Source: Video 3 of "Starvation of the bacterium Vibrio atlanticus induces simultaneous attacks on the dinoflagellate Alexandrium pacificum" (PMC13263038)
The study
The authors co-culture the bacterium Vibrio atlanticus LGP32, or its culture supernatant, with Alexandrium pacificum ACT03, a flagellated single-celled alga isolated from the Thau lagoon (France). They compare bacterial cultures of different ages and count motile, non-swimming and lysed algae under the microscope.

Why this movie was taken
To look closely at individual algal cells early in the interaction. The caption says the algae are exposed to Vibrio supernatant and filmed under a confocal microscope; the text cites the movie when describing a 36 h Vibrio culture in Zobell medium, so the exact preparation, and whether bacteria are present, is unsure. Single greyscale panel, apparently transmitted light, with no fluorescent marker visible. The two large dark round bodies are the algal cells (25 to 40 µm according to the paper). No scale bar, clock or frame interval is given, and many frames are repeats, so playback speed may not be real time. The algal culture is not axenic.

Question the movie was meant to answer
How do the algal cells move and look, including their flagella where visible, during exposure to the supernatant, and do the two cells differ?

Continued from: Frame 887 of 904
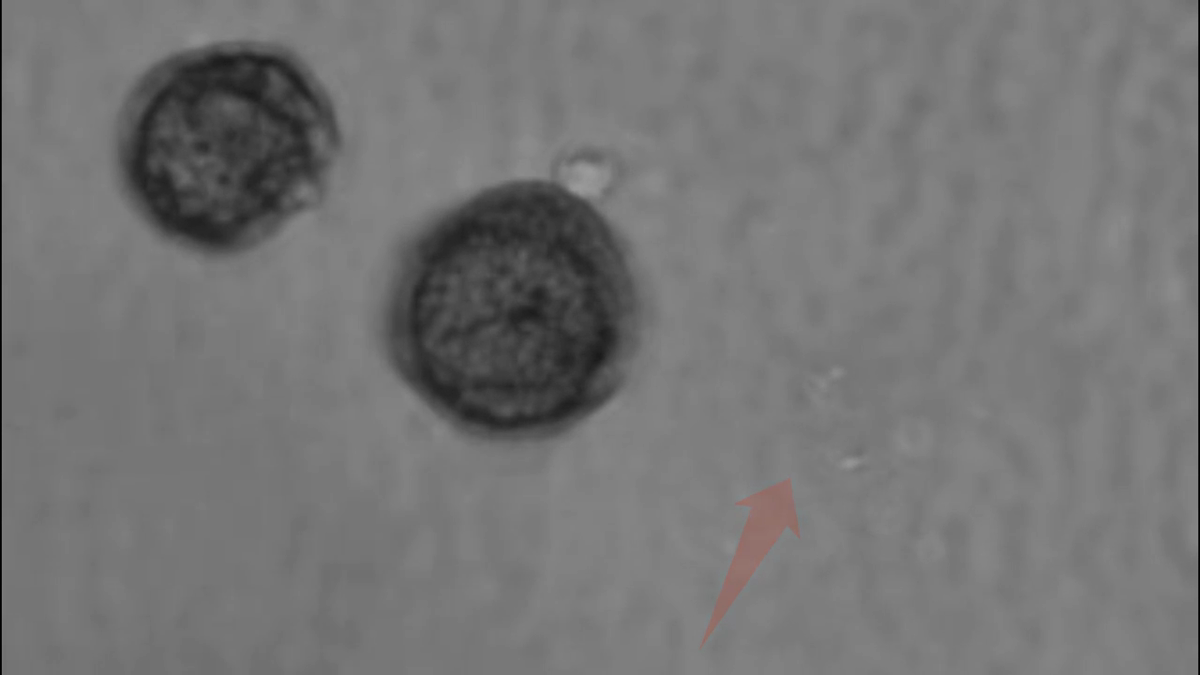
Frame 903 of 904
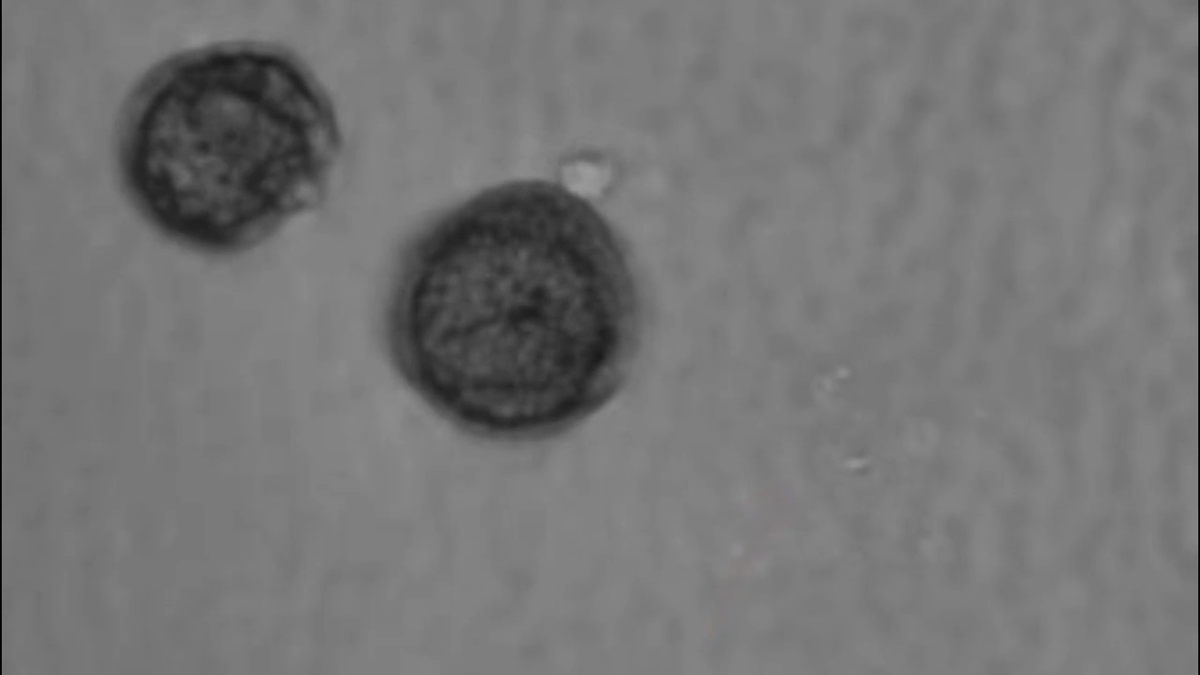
The two algae end the movie intact and immobile. Over this short interval neither turns, shifts or empties, and the pale body stays at the larger cell's margin. The ring-and-speck cluster and the rod-like body creep very slightly outward, continuing the passive drift, with no bending or independent path to suggest a beating flagellum or a swimming bacterium. The authors' arrow fades without uncovering a filament, so a shed flagellum remains a guess.

Retained contents show that these cells have not visibly lysed, but nothing in this second clip proves that they are alive. The strongest signs of activity remain in the first clip, where the smaller cell moved its probable flagellum and rocked back and forth by up to about 16° without swimming away. Both signs are absent here: the cell holds its angle to within about 1° throughout the clip. Loss of effective motility can therefore probably precede lysis, through adhesion, a weakened beat or flagellar loss. Untreated cells, a viability stain and a flagellar label would separate these.

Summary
In *Alexandrium*, a transverse flagellum in the girdle groove normally spins the cell while a longitudinal flagellum helps push and steer. Here, neither of two cells exposed to Vibrio material swims or makes a full spin in either clip.

In the first clip (frames 1–457), a strand with a fixed base on the smaller cell, probably its longitudinal flagellum, repeatedly extends, bends, swings and leaves focus. The cell rocks on the spot, turning by up to about 16° (around frame 200) and swinging back, with quick snaps near frames 85, 140 and 250. It is probably held to the glass or by mucus while its flagella still exert force. The larger cell turns by less than 1° until about frame 313, then by about 4°, and partly settles back.

After the probable cut (frame 459), the strand is never visible and the rocking has stopped. Loose material beside the larger cell drifts slowly outward until frame 903, at unequal speeds, as in passive flow. A brief loop (clearest in frames 759–771) comes and goes with focus and could be a coiled flagellum, membrane, mucus or overlapping objects. Abrupt changes near frames 659, 683, 759 and 773 are probably focus shifts.

Both cells keep dense contents throughout, so loss of swimming occurs without visible lysis. Frame numbers give order only, since real intervals are unknown.

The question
The movie answers this partly. Both cells are compact and full, and neither swims. They differ in the first clip: the smaller cell carries a moving, probable longitudinal flagellum and rocks repeatedly, while the larger shows no flagellum with certainty, turns only slightly and has a pale cap with a loose, curled edge.

In the second clip, both cells hold still. The larger has a pale body at its margin and drifting fragments nearby (frames 459–903). The arrow may mark a shed flagellum, but neither its release nor its identity is visible. The smaller cell's strand could be lost, paused or out of focus; the end of rocking favours a pause or loss, or a tighter hold. Without untreated cells, the movie cannot show that the supernatant caused the immobility or these differences.

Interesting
1. The smaller cell rocks up to about 16° and returns while its neighbour barely moves, so its flagella probably still produce force against a tether. I am moderately confident that this is active. Adhesion, a weakened beat or a failing transverse flagellum could each prevent swimming. High-speed imaging of both flagella, with tracer beads and cells held off the glass, would separate these causes.

2. The larger cell has a pale cap in frame 1 and a rounder pale body on a similar side from frame 459, which stays attached as fragments drift off. They could be one blebbing or mucus-secreting site, implying local damage to its covering. In the authors' Video 5, a cell exposed to a 126 h supernatant carries a much larger clear bleb. My confidence is low, since the cut hides any transition and the cell may have turned. Continuous imaging with membrane, cellulose and mucus stains would test this.

3. The rod-like body near the arrow can be followed from frame 459 to 903, fading and returning with focus and drifting at about the pace of a nearby speck, so it is not newly shed during the clip. It could be a bacterium, a fragment of theca or a piece of flagellum. I am fairly confident that it is one object, but not in its identity. Tubulin, membrane and DNA labelling, compared between filtered supernatant and sterile Zobell medium, would identify it and test its cause.

